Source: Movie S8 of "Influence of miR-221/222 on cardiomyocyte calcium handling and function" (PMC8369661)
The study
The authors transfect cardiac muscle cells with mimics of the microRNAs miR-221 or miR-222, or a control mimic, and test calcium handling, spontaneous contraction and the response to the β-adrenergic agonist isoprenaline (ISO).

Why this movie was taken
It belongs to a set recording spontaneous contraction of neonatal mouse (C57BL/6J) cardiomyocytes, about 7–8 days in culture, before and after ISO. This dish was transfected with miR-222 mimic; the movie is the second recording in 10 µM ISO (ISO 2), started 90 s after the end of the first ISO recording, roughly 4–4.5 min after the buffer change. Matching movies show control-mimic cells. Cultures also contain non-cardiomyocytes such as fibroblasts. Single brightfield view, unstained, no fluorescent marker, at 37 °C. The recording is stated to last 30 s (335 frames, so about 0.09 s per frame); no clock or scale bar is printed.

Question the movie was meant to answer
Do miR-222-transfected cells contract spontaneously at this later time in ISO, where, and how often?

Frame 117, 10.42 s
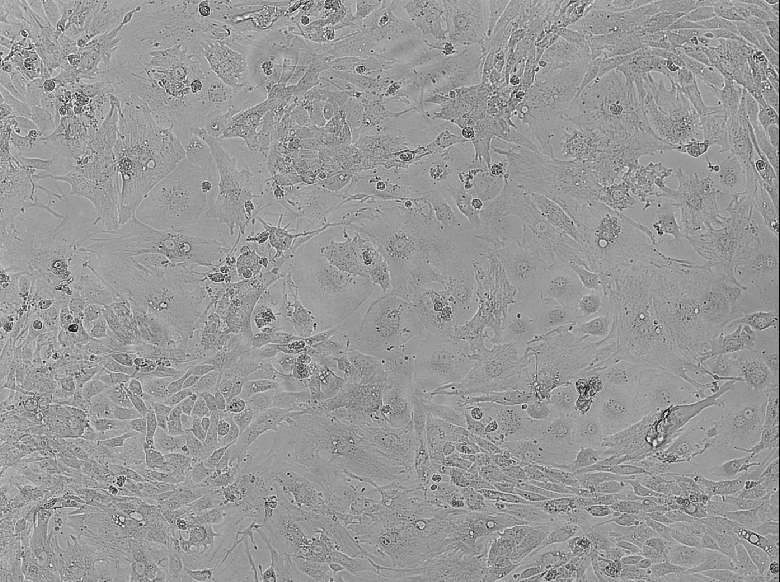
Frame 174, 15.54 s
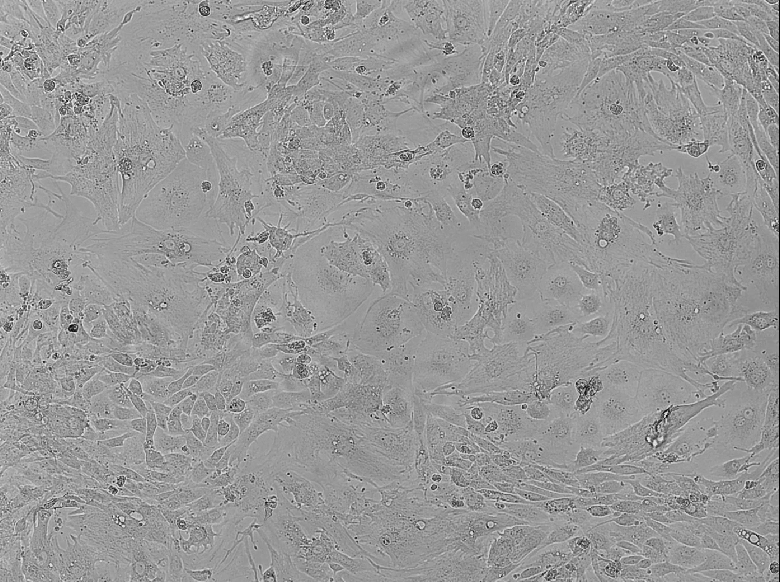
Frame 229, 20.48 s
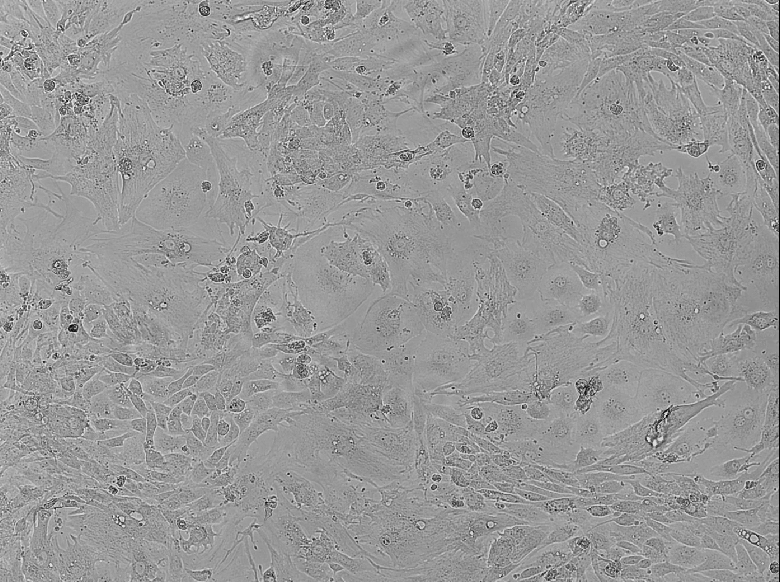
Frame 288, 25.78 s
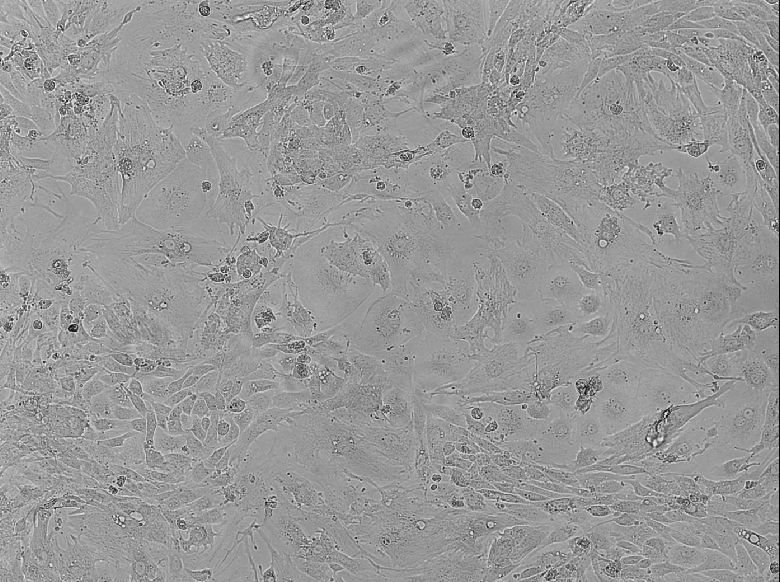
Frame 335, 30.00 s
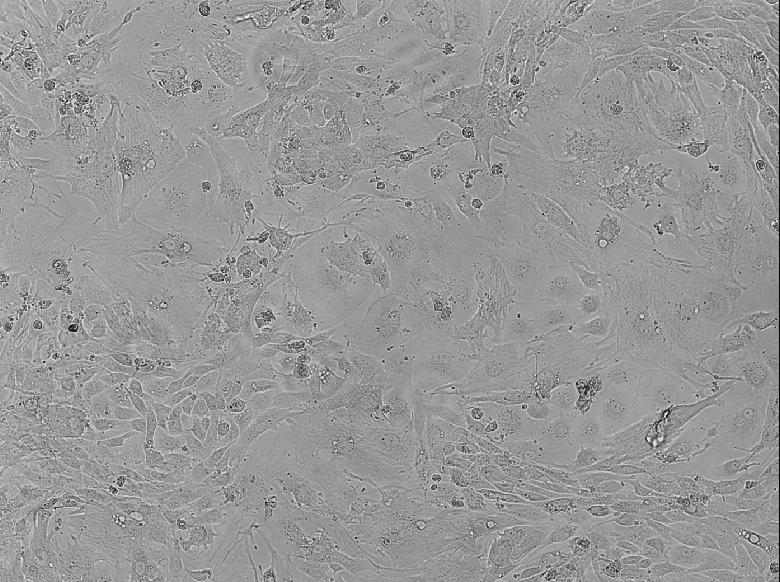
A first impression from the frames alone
Isolated cell has a self-ending fast run that speeds up and slows down gradually. Per the notes, this cell twitches only 2-3 times per 5 s at first. It accelerates after about 10.4 s, runs at about 4-5 per second from about 14.5 to 20.5 s, slows, stops near 23.4 s and is then almost silent. The coupled network stays near 2 per second throughout. Gradual onset and offset fit a drifting pacemaker or calcium-driven triggered activity better than a re-entrant circuit, which usually starts and stops abruptly (inference). The matching recordings reportedly show runs in both isoprenaline recordings but only about eight twitches before the drug, so the runs may depend on isoprenaline. The frame rate is about 11 per second, so a true rate of about 6.5 per second could alias to 4-5 per second.

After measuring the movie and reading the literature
One heart cell races, then stops, under isoprenaline
In a dish of heart cells given an adrenaline-like drug, one star-shaped cell (1 of 24 marked spots) speeds up on its own to about four and a half to five beats a second, does not fully relax, then slows and falls silent, in both of the two recordings made in the drug.

Not tested: voltage, calcium, faster imaging, blockers and other dishes are absent, so mechanism and drug dependence are open. What follows is one cell in one dish.

The burst is real. The many-cornered cell near the top centre, the authors' ROI 6, beats about once every three seconds at first while its network contracts near 2 per second. From 9 s its intervals shorten smoothly from 14 frames to 2-3. It peaks at 4.9 beats per second if the movie lasts 30 s, or 4.4 at the 10 frames per second the supplement states. It slows, stops at 23.4 s and then beats three times. The network is steady.

The motion belongs to this cell or a very small group: isolated and run beats move the same pixels, and adjacent patches keep other rhythms. Coincidence with network beats is borderline in this movie and absent in the earlier one, so weak capture is not fully excluded.

It repeats in 2 of 2 ISO recordings. Before ISO the cell made eight twitches, six clustered at up to about 1.8 per second. A slow episodic tendency therefore preceded the drug, and time is confounded with ISO.

No other marked spot clearly matches. Of 22-23 measurable ROIs per movie, ROI 6 passes in both ISO movies; ROI 13 passes in ISO 2 and ROI 23 before ISO, but their traces are irregular, without a ramp. ROI 21 is fast even before ISO.

During the run the cell does not fully relax. Residual shortening reaches 12-18% of a beat. At matched 4-frame intervals it is larger on the way down than up in both movies, and it fades over 10-15 frames after the last beat, although isolated beats relax within 3 frames. Against this, 3-frame intervals in ISO 1 show no difference, and samples are tiny. A slowly loading variable, such as calcium or sodium, would fit (inference).

Gradual onset and offset, lagging tone and post-run silence favour intrinsic pacemaking or triggered activity over re-entry; those two cannot be separated. Aliasing is not formally excluded.

It says nothing about miR-222. The mimic-control monolayer also drifts between about 2 and 4 per second in ISO, and the paper's control ISO 1 trace slows. ROI 6 is not plotted and presumably enters the 30 s dish mean. Bursts with pauses in neonatal cultures are known. What is left is a clear single-cell example that a beats-per-30-s count hides.

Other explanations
1) Passive tug by a neighbour: 0.05. Adjacent patches follow other rhythms; motion map is centred in the cell.
2) Micro-re-entry with the touching strand: 0.1. Predicts abrupt start at fixed rate; both runs ramp. A slowly changing circuit is not excluded.
3) Intermittent n:m capture by the network: 0.1. Coincidence with network beats is at or just above the 95th percentile of the shift null in S8 for ROI 11 and lower-left (0.56 and 0.58 vs 0.56), against my reading; it is within the null in S7 (0.38, 0.42).
4) Noise or codec artefact: below 0.02; peak/MAD about 100 or more in two files.
5) Aliasing: changes peak rate only. f and 1-f fit equally. Ramps through 4, 3, then mixed 2-3-frame intervals on both sides favour the lower rate, about 0.85 (inference).

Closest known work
Nearest: PMC4452796 (opened, keyword passages). Neonatal rat monolayers show 'occasional pauses between bursts of faster beats' on soft PDMS. Same: bursts and pauses in neonatal cultures. Differs: monolayers; ISO tended to stabilise rhythm. Left as new: one cell's smooth ramp up and down with lagging residual shortening while the network stays steady.
PMC8997967 (opened, keyword passages): ISO starts firing in dormant mouse sinoatrial cells; no self-ending run in the passages.
PMC8178324 (opened, keyword passages): variable beat intervals of isolated mouse primary cells; no ISO burst in the passages.
PMC9541716 (opened, no keyword hits): beat-rate variability of murine cultures.
PMC4629026 and PMC8063038: search abstracts only. PMC21500, bursting calcium rotors: reference title only, unavailable. From memory, not verified: coronary-sinus triggered runs that accelerate, slow and stop through the sodium pump; search failed.

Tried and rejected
ROI census of the 24 marked spots (run-like = 4-s rate at least 3 and at most 1.25/s): ISO 1 flags ROI 6 only (22 measurable); ISO 2 flags ROI 6 and 13 (23 measurable); pre-drug flags ROI 23 and not ROI 6 (23 measurable). Traces of ROI 13 and 23 show no smooth ramp: irregular intervals and mixed small and large peaks. ROI 21 is fast and irregular before ISO too, so fast beating alone is not peculiar to ROI 6 or to ISO. The tile scan flags ROI 6 in both ISO movies, a 6-tile patch beside it in S7, and many control tiles.
Rejected: RMS from a quiet frame as resting tone, because field drift dominates; waveform asymmetry as an alias test; miR-222 specificity (one dish each, transfection unmarked). One tile-scan call returned nothing and was rerun.

